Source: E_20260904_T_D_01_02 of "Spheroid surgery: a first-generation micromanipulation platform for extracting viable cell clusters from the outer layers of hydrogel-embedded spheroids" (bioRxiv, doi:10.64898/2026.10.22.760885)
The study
The authors build a manual, pressure-controlled glass micropipette system and test whether small groups of cells can be taken from the outer layers of living spheroids (HeLa Kyoto or T-47D) embedded in a synthetic dextran hydrogel (TrueGel3D).

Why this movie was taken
It records one manipulation attempt. It has no caption; by the paper's naming scheme it is dated 4 September 2026, line T-47D (human breast cancer), target type D (read as doublet, two cells), specimen 01, attempt 02. It appears to be the live Dodt gradient-contrast view from the upright microscope (40x water-immersion objective): single panel, greyscale, no fluorescent marker. The tapered glass object is the borosilicate micropipette, filled with trypsin; positive or negative pressure can be applied through it. Tips across the study were about 3.5 to 14 µm in outer diameter. No clock or scale bar is visible in the frames shown; many frames are repeats, so the real frame interval is unknown.

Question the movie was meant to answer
What happens to the targeted cells and to the spheroid when the micropipette is used on the spheroid's outer layer?

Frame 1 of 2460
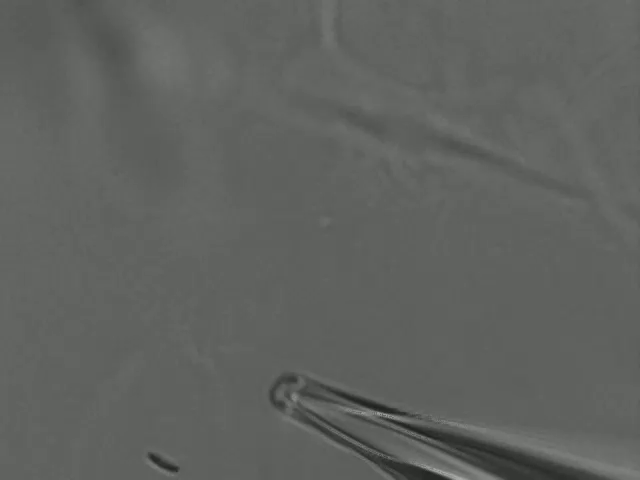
The system is a T-47D breast cancer spheroid held in a dextran hydrogel, and the experiment asks whether about two cells can be freed from its outer layer. T-47D cells are luminal epithelial cells. In other work they are bound to each other by E-cadherin junctions linked to cortical actin, with integrins gripping whatever matrix surrounds them, so each surface cell is held by its neighbours. The pipette can attack that hold in two ways: trypsin cuts the outer parts of adhesion proteins, though calcium partly shields cadherins, and suction pulls on the membrane and cortex. Whether a cell detaches, stretches or tears should depend on which gives way first: its junctions or its own cortex. The gel may also resist the pipette and hold the spheroid in place.

At this moment the cells have not been engaged. The pipette tip is sharp, but no cell outline or spheroid edge is recognisable around it, so the spheroid probably lies outside the field or at another depth. The faint streaks and line beyond the tip are probably creases or boundaries in the gel, although blurred out-of-focus material cannot be excluded. The small dark rod near the tip cannot be identified and is too slender to resemble a rounded T-47D cell. Nothing here yet shows pressure or trypsin acting on cells.

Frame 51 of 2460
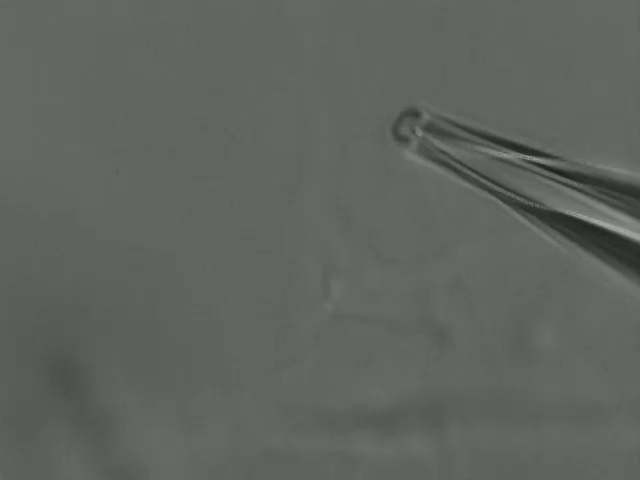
The T-47D cells are still untouched. No cell outline or spheroid edge has come into view, so trypsin and suction have had nothing visible to act on, and the cells' junctions and cortex remain untested. The operator is still positioning the pipette: its tip leaves the field, returns blurred and is then brought back into focus.

The faint line and streaks probably belong to the hydrogel. They shift together as the field is moved, and their form changes with focal depth, as expected of tilted creases or internal boundaries rather than separate cells. This modestly supports the earlier reading. The tip passes close to the short line without visibly bending it or dragging the streaks along. The pipette is therefore probably in fluid above the gel or at another depth, although a small deformation could be missed at this contrast. Whether the gel resists the pipette is still unknown.

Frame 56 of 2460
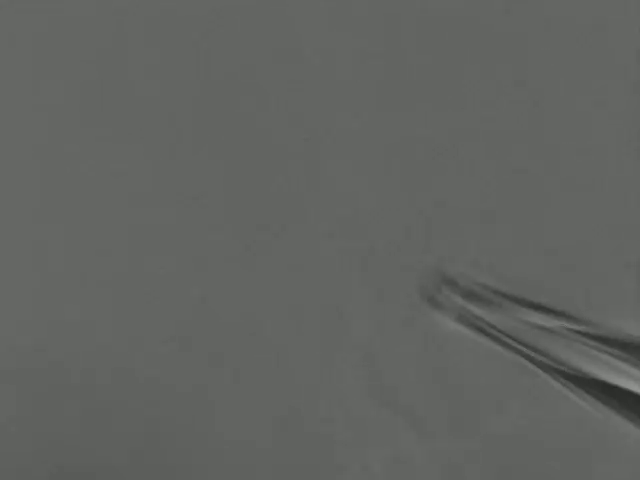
The T-47D cells remain out of view and show no response to the pipette. With no cell border or spheroid edge near the tip, nothing here shows trypsin or pressure reaching their junctions.

The operator is still searching in position and depth. The tip has moved and softened while the shaft behind it stays crisper, so if the pipette slopes down toward its tip, as is usual on an upright microscope, the tip now probably lies slightly below the focal plane. Most of the streaks and the short line attributed to the gel have faded, leaving only a faint wavy trace near the tip. Their loss fits a change of depth or field better than any change in the gel itself, and nothing shows the gel being pulled or torn. Any trypsin leaking from the tip would be diluted by the surrounding fluid, but neither its flow nor its effect can be seen here.

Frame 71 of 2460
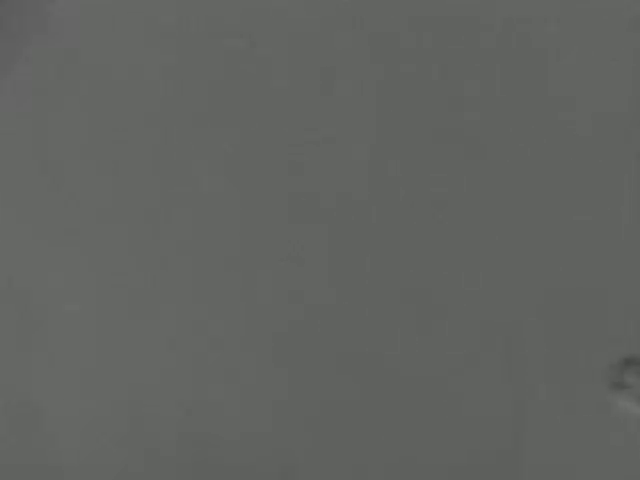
The T-47D cells still show no response, because the pipette has not met any recognisable cell. The operator first brings the tip into focus, showing a small ring that is probably the rim of its mouth. It appears unobstructed, so no cell or fragment seems to be held there, though pressure and trypsin flow remain invisible. The pipette then blurs and ends at the edge of the field, most simply because the field or pipette is being moved.

A soft shadow now appears in the far corner, roughly on the side the tip points toward. It could be the first out-of-focus edge of the spheroid, whose dense cell mass would scatter light, but it has no cell outlines and uneven illumination could look the same. Faint branching lines sharpen alongside the tip and then vanish as focus or field changes, again fitting gel boundaries at a fixed depth; nothing shows the gel being pulled or torn.

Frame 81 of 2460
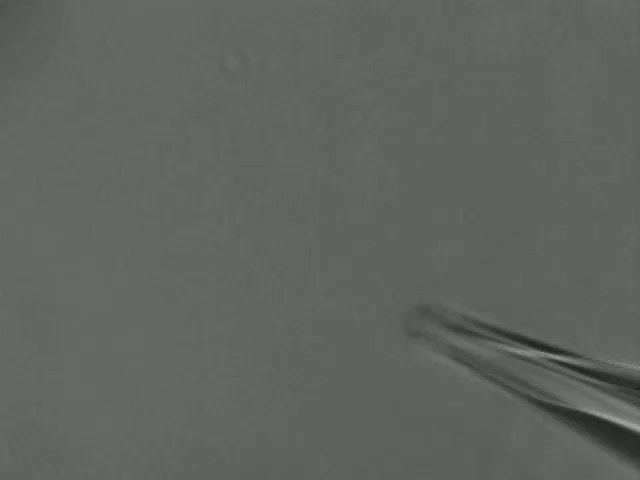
The T-47D cells are still untouched: no cell border or spheroid edge lies at the pipette, so their junctions have not yet been challenged. The operator has brought the pipette well back into the field, toward the corner shadow. A faint ringed speck in the sample shifts only slightly during this move, so the pipette is travelling largely independently of the specimen. Its tip is softer than its shaft, so it probably still lies below the focal plane.

The shadow persists and looks slightly darker and broader. That modestly favours the out-of-focus spheroid edge over uneven illumination, though without cell outlines it remains a guess. The speck, about as wide as the pipette tip or narrower, could be debris, a gel inclusion or a small cell fragment; its blur prevents identification. It holds still once the pipette is in place, so no visible flow is carrying it, although it may be trapped in gel or too distant to feel any outflow.

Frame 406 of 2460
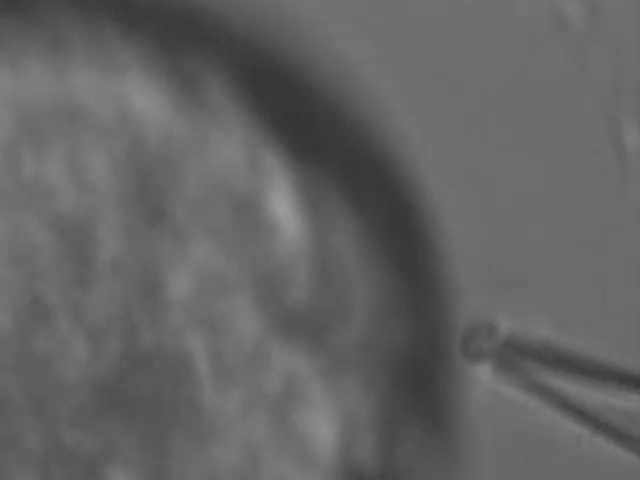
The T-47D spheroid has now been found, and the pipette waits just outside its surface, but the cells still show no response. The target is a dense, rounded mass with mottled cellular texture. It is probably not the source of the earlier corner shadow: as the field moves, that shadow shifts along with a neighbouring blurred mass, and the target enters beside it as a second, larger one. The target's smooth outline suggests compacted surface cells, probably pulled together by E-cadherin junctions and cortical tension. The thick dark rim is probably mostly light bent by the steep edge, not a distinct cell layer, and it hides the borders of any target doublet.

The operator moves to the spheroid, brings the tip beside it and holds it there. The margin does not dimple, bulge or shed cells, so neither suction nor trypsin has visibly loosened a junction. The later narrowing of the gap coincides with refocusing, which blurs the texture and gel streaks, so contact is not established. The round form at the tip is most likely its defocused mouth, not a captured cell.

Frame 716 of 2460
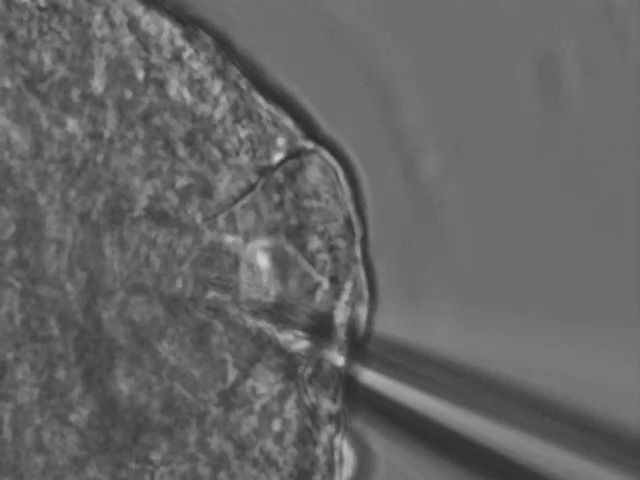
The spheroid's outer layer is now under repeated mechanical load. The pipette reaches the margin and is then seen extending past it into the cell mass, where its tapered walls are briefly sharp. It could be sliding over or under the curved surface, but a crease running inward from the margin, absent before contact, and a newly angular outline beside the pipette suggest that it is pushing on the tissue. Partway through, the tip backs right out: its open mouth sits clear of the margin around frame 656 with no cell or strand visible on it. It then enters again, so the first pushes did not visibly free anything.

The crease recurs at the same site whenever focus is good, and a short dark trace of it remains while the pipette is out, so it is probably a real fold or a cleft between cells that does not fully close when the load is removed. The wedge between it and the pipette stays joined to the spheroid. Linked junctions and cortices would spread the load over several cells in this way, and trypsin's contribution cannot be separated from force. The small rounded bulge below the pipette was there before contact and stays attached. The smooth outline noted earlier was partly defocus.

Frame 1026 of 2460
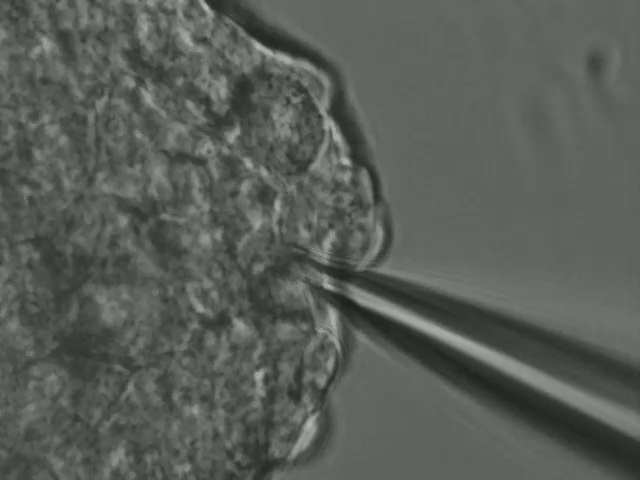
The outer layer has moved from being pushed to being pulled, and its hold has partly given way. The pipette grips the margin, probably by suction, and draws it into a broad cone. A pull spreading over many cell widths fits stress passing through cadherin junctions and linked cortices. The tissue then parts from the tip except for a cord that starts nearly as wide as the tip and thins to a thread. The cord is probably stretched membrane and cytoplasm, though sticky matrix or released DNA could look similar.

As the cord stretches, a rounded, granular, notched body, about twice as wide as the tip, appears free in the gap, clear of both the spheroid and the pipette (frames 896–906). This is probably a loosened cell or a large cell fragment. Just before, a granular clump sat at the mouth, so the body may have been lost from the tip, perhaps by a drop in suction or a push of fluid. The pipette then passes over it and it is lost from view, so its fate is unknown. The cord comes off the tip, leaving a short stub on the margin.

The pipette is now back in a notch in the margin. The cone has relaxed, suggesting largely elastic recoil, but the edge is lobed, with rounded cell-like bulges beside the notch. Trypsin-weakened contacts and rounding under cortical tension could explain this, as could pulling or a different focal plane. A body is therefore loose, but removal of the intended doublet is not shown.

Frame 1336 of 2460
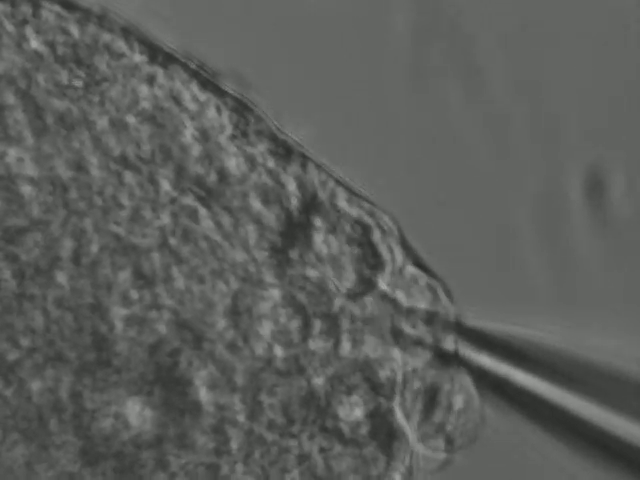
The spheroid's outer layer stays cohesive under repeated engagement, but its surface has been disturbed: the lobe beside the old notch grows into a rounded, roughly cell-sized bulge outside the margin, with a smaller one below it. When the pipette backs away, the larger bulge is first drawn out toward the tip, joined to it by a faint thread, and then settles back into a dome. Both bulges stay attached, so neither depends on continuing suction. The larger one is at first pale and smooth, as in a bleb, where membrane lifts off a damaged actin cortex and fills with cytosol. It later looks granular, which equally suits a loosened cell rounding up after its contacts were pulled or cut by trypsin; focus also affects this texture.

The tip comes away twice with no cell at its mouth, but each time a very fine thread trails from it toward the tissue. These threads are probably thin membrane tethers or sticky extracellular material, so contact with the glass had gone beyond simple touch. Removal remains unproven, because something already drawn up the shaft could be missed.

The pipette has now gripped the margin just beside the bulge. The margin is drawn to a local peak, probably by suction, while neighbouring cells remain joined, so the remaining junctions and cortices still carry the load.

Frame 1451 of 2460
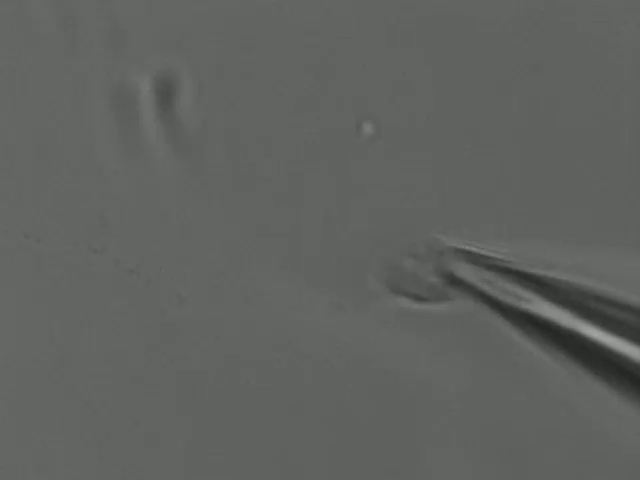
The remaining junctions have given way: the pipette has pulled a rounded, roughly cell-sized body off the spheroid. First the gripped tissue is drawn into a granular peak beside the bulge, and a grey plug appears inside the pipette mouth. The break then comes quickly, within about 10 frames, and the body is carried off at the tip until the spheroid leaves the field. The plug lengthens from about one tip width to two during and after the break, then stops. This is good evidence that suction is drawing cell material into the lumen and holding the body. Its neighbours stay behind in a cohesive margin, so cell-cell contacts failed before the whole layer tore. Trypsin may have weakened them, but pulling alone could do the same.

The bulge itself stays on the spheroid. At the break a line separates a smooth part of the body from a more granular, ragged one, so it could be two cells, or one cell with a bleb or torn membrane; a doublet and an intact membrane are both unproven. A line of faint specks runs from the spheroid toward a pointed edge of the body and may be the remains of a tether. The body later lies longer along the pipette and thinner across it, even in a sharply focused view. This is a real change of shape or orientation, probably as suction or repositioning shifts it on the mouth.

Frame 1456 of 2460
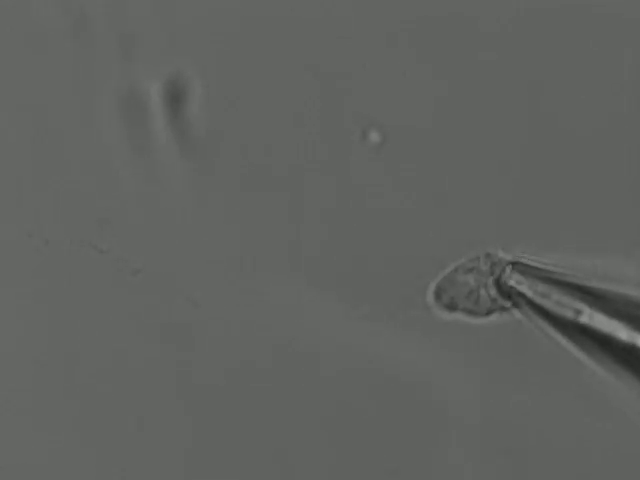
The detached T-47D body is still held at the pipette mouth, now well away from the spheroid, and refocusing shows it more clearly. Its margin is continuous and gently lobed and its interior granular, which fits a cell or small cell cluster better than an empty bleb. Its flattened form persists in sharp focus: a body that was nearly round soon after the break is now about 1.4 times as long as it is wide. It has therefore been deformed or turned on the mouth, rather than merely blurred.

Fine creases converge on the mouth, probably membrane and cortex being drawn in by suction. Inside the lumen, a greyer stretch ends at a distinct step about two tip widths behind the mouth. This is probably a tongue of aspirated cytoplasm or cell material, since it appeared when the tissue was gripped and lengthened as the body came away. It has now stopped advancing. The bulk stays outside, so the cortex, or the nucleus if one is present, may be resisting entry through the narrow opening.

The body is about twice as long as the tip is wide, and no clear border now divides it, so one cell or two remains open. A clean outline does not prove the membrane is intact.

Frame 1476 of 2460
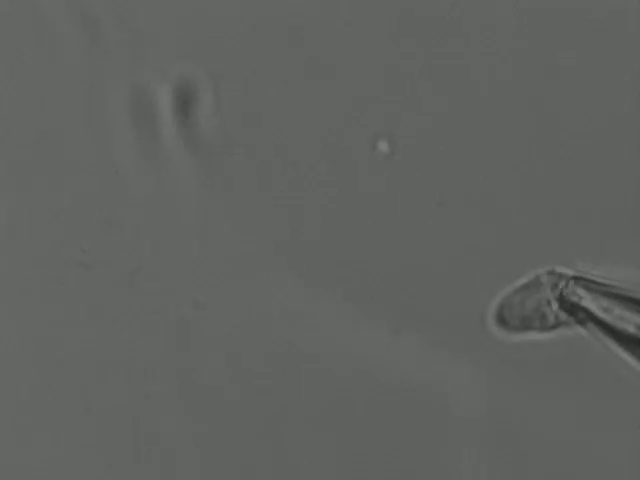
The detached T-47D body stays firmly held as the pipette is withdrawn farther, and it trails no tether, so its link to the spheroid appears fully broken. The body keeps its place on the mouth while the background shifts much less, with no sign of slipping or shedding pieces.

The body keeps nearly the same size and lobed outline, and the step inside the lumen stays at a similar distance behind the tip until it reaches the edge of the field. Whatever fills the lumen is therefore not visibly advancing. If this is aspirated cell material, cortical tension, and perhaps the nucleus, is probably balancing modest suction. The body's edges also overlap the sides of the rim, so sticking to the glass could contribute to the hold.

Its granules and creases fade and return with focus, so they do not show a change inside the cell. No bleb grows and no collapse is visible, which argues against gross rupture but does not prove viability. One cell or two is still unresolved.

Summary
A T-47D spheroid behaves as a cohesive tissue, probably because cadherin junctions and linked actin cortices share load between neighbouring cells. Removing cells means breaking those contacts before the cells themselves tear.

Through frame 81 the pipette met no recognisable cells. By frame 406 it waited beside the intact margin. By frame 716 it had pushed on the outer layer, backed fully out (about frame 656) and re-entered; the layer became angular and creased but shed nothing. Between frames 716 and 1026 the pipette drew the margin into a broad cone. The tissue parted except for a thinning cord, and a rounded, cell-sized body appeared free in the gap (frames 896–906) before being lost from view. The margin largely recoiled, leaving a lobed edge. By frame 1336 a cell-sized bulge had grown beside the old notch, fine threads had trailed from the withdrawn tip, and the margin was gripped again. Between frames 1356 and 1366 the contacts failed quickly and a granular body came away on the mouth, where it stayed through frame 1476. The step-by-step notes end there, but the movie continues. The body leaves the tip by frame 1526, the pipette returns, and between about frames 1841 and 1856 it pulls off a group of rounded cells. By the end (frames 2251–2456) an elongated body with two halves lies free of the pipette. The frame interval is unknown, so these events cannot be timed in seconds.

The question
The targeted outer layer deforms, resists and recoils, then yields bodies of cell size: one loose in the gap (frames 896–906), one carried off on the mouth (frames 1361–1476) and a group in a later attempt (from about frame 1856). The spheroid is disturbed locally, with a notch, lobes and bulges, but its visible margin stays joined through frame 1856. Detachment is therefore clear.

A doublet is not shown by frame 1476: the body on the mouth is about twice as long as the tip is wide, with a dividing line only briefly at the break. The final two-part body is the best candidate for the intended pair, although two nuclei are not seen. Continuous outlines argue against gross rupture, but viability and membrane integrity are not tested. The plug that lengthens inside the lumen supports suction as part of the hold. The shares of pulling, sticking and trypsin cannot be separated without pressure records or a trypsin-free control.

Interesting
1. The outer layer resists and largely recoils from the first pull, although a loose body already appears then; later grips free more. Contacts may weaken through accumulated damage or trypsin exposure. I am fairly sure of the sequence but unsure of the cause, since grip site and pressure may differ. Repeated pulls at measured pressure, with and without trypsin and with labelled E-cadherin, would test this.

2. A rounded bulge grows beside the pulled site, stays attached when the pipette backs away, turns granular, and seems to leave with the group removed later. This favours a loosened, rounding cell over a bleb on a damaged cortex, but does not prove it. Membrane, F-actin and nuclear labels plus a dye-exclusion test would distinguish these.

3. A plug inside the mouth lengthens from about one tip width to two as the body breaks away (frames 1341–1426), then stalls while the bulk stays outside (frames 1456–1476). Aspirated cell material held back by cortical tension or a nucleus is the likeliest reading, although low suction or glass adhesion could also stop it. My confidence is moderate for aspiration and low for what stops it. Nuclear labelling, stepped pressure and myosin inhibition would test it.

